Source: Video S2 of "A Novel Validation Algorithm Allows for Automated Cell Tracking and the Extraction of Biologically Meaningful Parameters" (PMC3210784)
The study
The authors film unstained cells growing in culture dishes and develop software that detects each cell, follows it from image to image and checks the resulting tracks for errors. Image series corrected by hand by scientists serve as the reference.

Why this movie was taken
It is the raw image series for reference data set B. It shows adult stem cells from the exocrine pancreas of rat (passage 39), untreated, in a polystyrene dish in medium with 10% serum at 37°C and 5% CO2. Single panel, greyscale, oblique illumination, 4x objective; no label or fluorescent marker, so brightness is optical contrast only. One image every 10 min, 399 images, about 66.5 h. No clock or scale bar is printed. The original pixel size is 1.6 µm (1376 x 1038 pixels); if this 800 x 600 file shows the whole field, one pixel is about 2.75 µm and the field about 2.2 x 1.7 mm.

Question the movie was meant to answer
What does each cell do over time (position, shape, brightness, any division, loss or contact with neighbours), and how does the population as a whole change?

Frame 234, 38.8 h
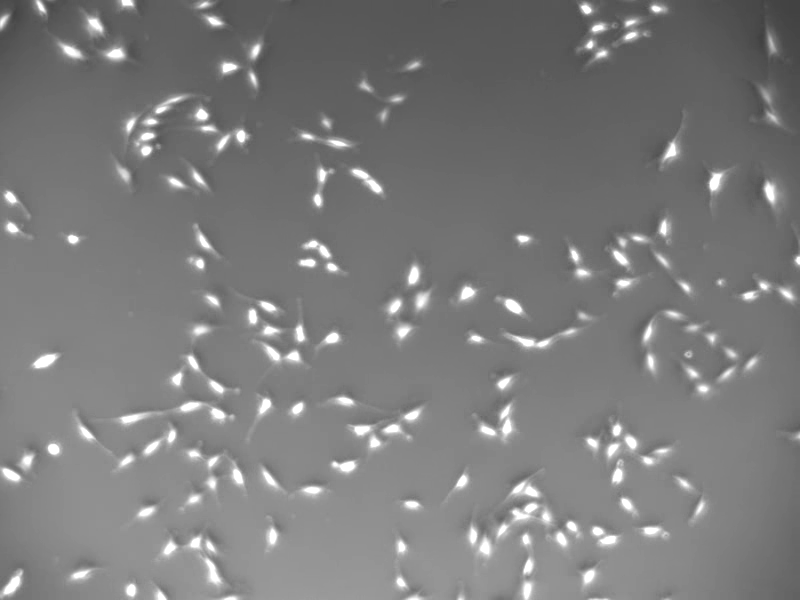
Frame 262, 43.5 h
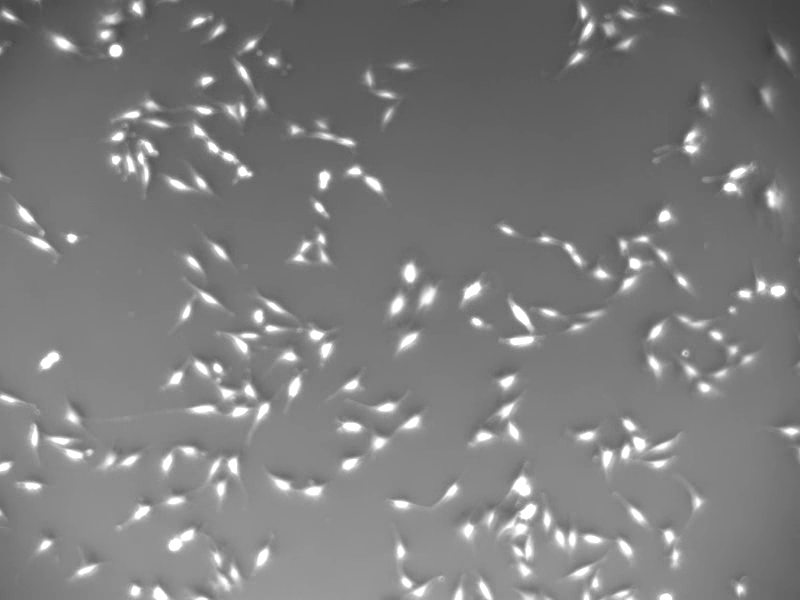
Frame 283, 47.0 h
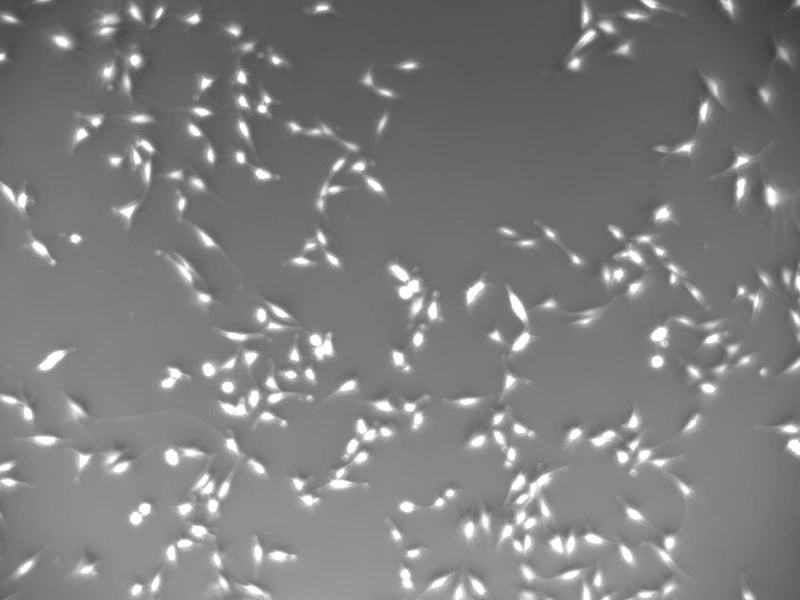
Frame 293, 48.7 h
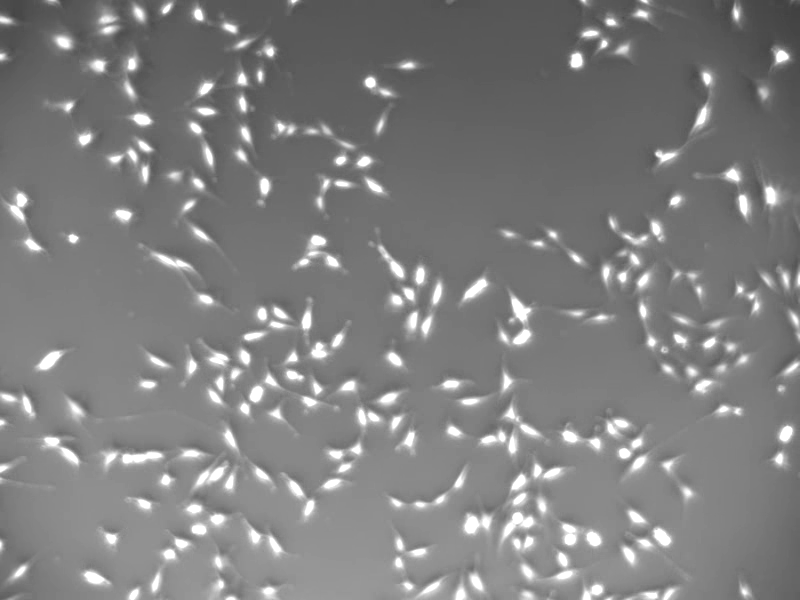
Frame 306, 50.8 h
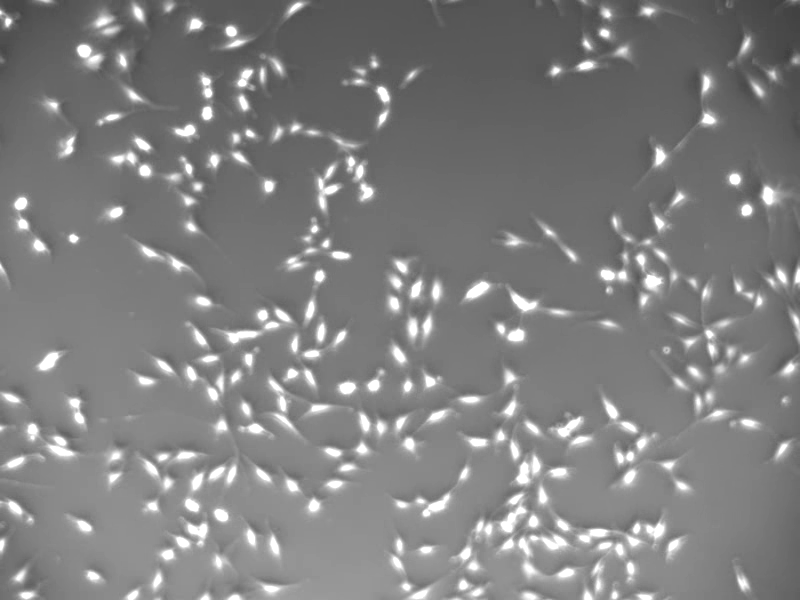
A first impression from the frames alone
A probable third cytokinesis failure, in a different founder's line, produces a large cell that does not divide for about 28 h. The notes assign the non-dividing discs to the columns, whose founder failed cytokinesis early. Traced back through the close-ups, the right-hand disc seems to come from elsewhere. It remains a single large cell in every panel from 38.0 h to 66.5 h. It is first a very large spindle (41.7 h), then a shorter body, and from about 59 h a round disc. Before that, a cell in this place is a sphere at 34.2 h and an elongated body with two swellings at 36.0 h, and only one big body is seen at 38.0 h. Its apparent ancestor is the tall isolated spindle, seen as two cells at 22.7 h. Seen: rounding, a two-part body, one large persistent cell. Inference: furrow regression, then withdrawal from the cycle. A sister leaving or poor sampling between 34 and 38 h could give the same appearance. If true, spontaneous failure arises in more than one lineage and one outcome is an enlarged, non-cycling cell beside relatives that keep dividing.

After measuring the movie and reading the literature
Separated sister cells rejoin into one lasting cell
In one film, a dividing stem cell's two daughters moved about 0.1 mm apart and began to spread, yet within about 80 minutes they came back together into what looks like one large cell, which did not divide in the remaining 30 hours.

Two cautions come first. The films carry no marker, so whether the merged cell has two nuclei, one membrane or a doubled genome could not be tested. And only Figure 12 of the paper's figures was opened.

The cell that ends as the right-hand of three round discs was suspected of failing to divide by furrow regression. The full-rate frames show something else. Its mother, from an isolated spindle separate from the foursome's founder, is a sphere at 34.0 h and two touching spheres at 34.8 h. The daughters then part completely and spread, their centres up to 38 px, about 105 µm, apart. They return, touch at 36.0 h, and the waist between them is gone by 36.5 h. Phase contrast of the same field shows the same steps. One body is then followed for 30.3 h without dividing, though a small neighbour touching it divides.

One other pair in this movie does likewise: at 18.3-19.0 h a cell near the right edge splits clearly and rejoins. It is not a descendant of this line, which had not yet divided. So 2 events are seen in this movie, from a search that undercounts, and none is clear in the one other movie scored. A third event, in the foursome's founder, is only a pinch and return.

The cause is inferred. A strand at 34.8-35.0 h and a bead midway at 35.8 h suggest a surviving bridge. Three measurements go against it or leave it open: no link is resolved at the widest separation; the neighbouring sisters show a similar bead, touch, and come apart again; and the merged area is about a fifth below the two sisters together. Fusion after full separation, or two stacked cells, remain possible.

That the failure stopped the cell dividing is not supported. Of three cells that rejoined or regressed, one stays undivided, one divides again and one is unresolved; a normally separated cousin also appears undivided.

The passages read in the paper do not report the event; they say fusion is the one event the tracking rules may miss. Rejoining of sisters along a regressing bridge is known in Hodgkin lymphoma cells. What remains new is a clear spontaneous case in an untreated, adherent stem-cell culture, with sisters that had spread far apart first.

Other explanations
1. Fusion after complete abscission: about 20%. For: no link at 213-214; separation of about 105 µm. Against: strand at 211; partners are sisters. Untested.

2. Two cells stacked, or one inside the other, that only look like one: about 10%. For: published look-alike in which sisters seemed fused but rounded separately 31 h later; merged area below the sum; no later mitosis here to test it. Against: one outline in phase contrast and one smooth disc for 30 h.

3. Early furrow regression, as the first reader inferred: about 4%. It fits the coarse panels; the full-rate frames show six frames with two separate bodies.

4. A sister leaving unseen, tracking swap, splice or compression artefact: about 1%. All bodies are accounted for in frames 210-236; two optical channels agree.

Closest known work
Nearest, opened: PMC4416800, Hodgkin lymphoma lines. 3.2% of cells finished furrow ingression, stayed joined by a thin bridge that regressed, and became binucleate; large cells proliferate more slowly; under 1% looked fused but later rounded as two cells. Same: ingression completed, then rejoining. Differs: nuclei and bridge seen there; suspension lymphoma cells. Left as new here: the cell type (untreated adherent rat pancreatic stem cells) and the spreading to about 105 µm before return, in one event.

PMC6721694 (passages read): polyploid cancer cells after heat by slippage, cytokinesis failure or fusion; differs in stress. Its references list Sasaki & Hayashi 1979, a nuclear thread bridging sisters before radiation-induced fusion (title only).

Abstract only: PMC5432067, re-fusion of tethered Hodgkin sisters; PMC5438690, binucleate cells in spheroids; PMC3742022, rat pancreatic stem cells, opening says nothing on fusion. Not opened: Rengstl 2013, PMC3870723.

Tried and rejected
Missing sister in frames 210-236: none. Disc as part of the foursome: not supported. Second fusion at frames 232-250: not claimed, the contact opens again. Detector: found this event and frame 111; missed the regression at 33-38, so it undercounts; four main candidates, including (245,24) at frame 36, and 35 in S5 not viewed. Nuclei in phase contrast: not resolved. Bead at 216 as proof of a bridge: dropped, because the neighbouring pair shows one without merging. Earlier wording that several unrelated founders show rejoining: narrowed to two events.

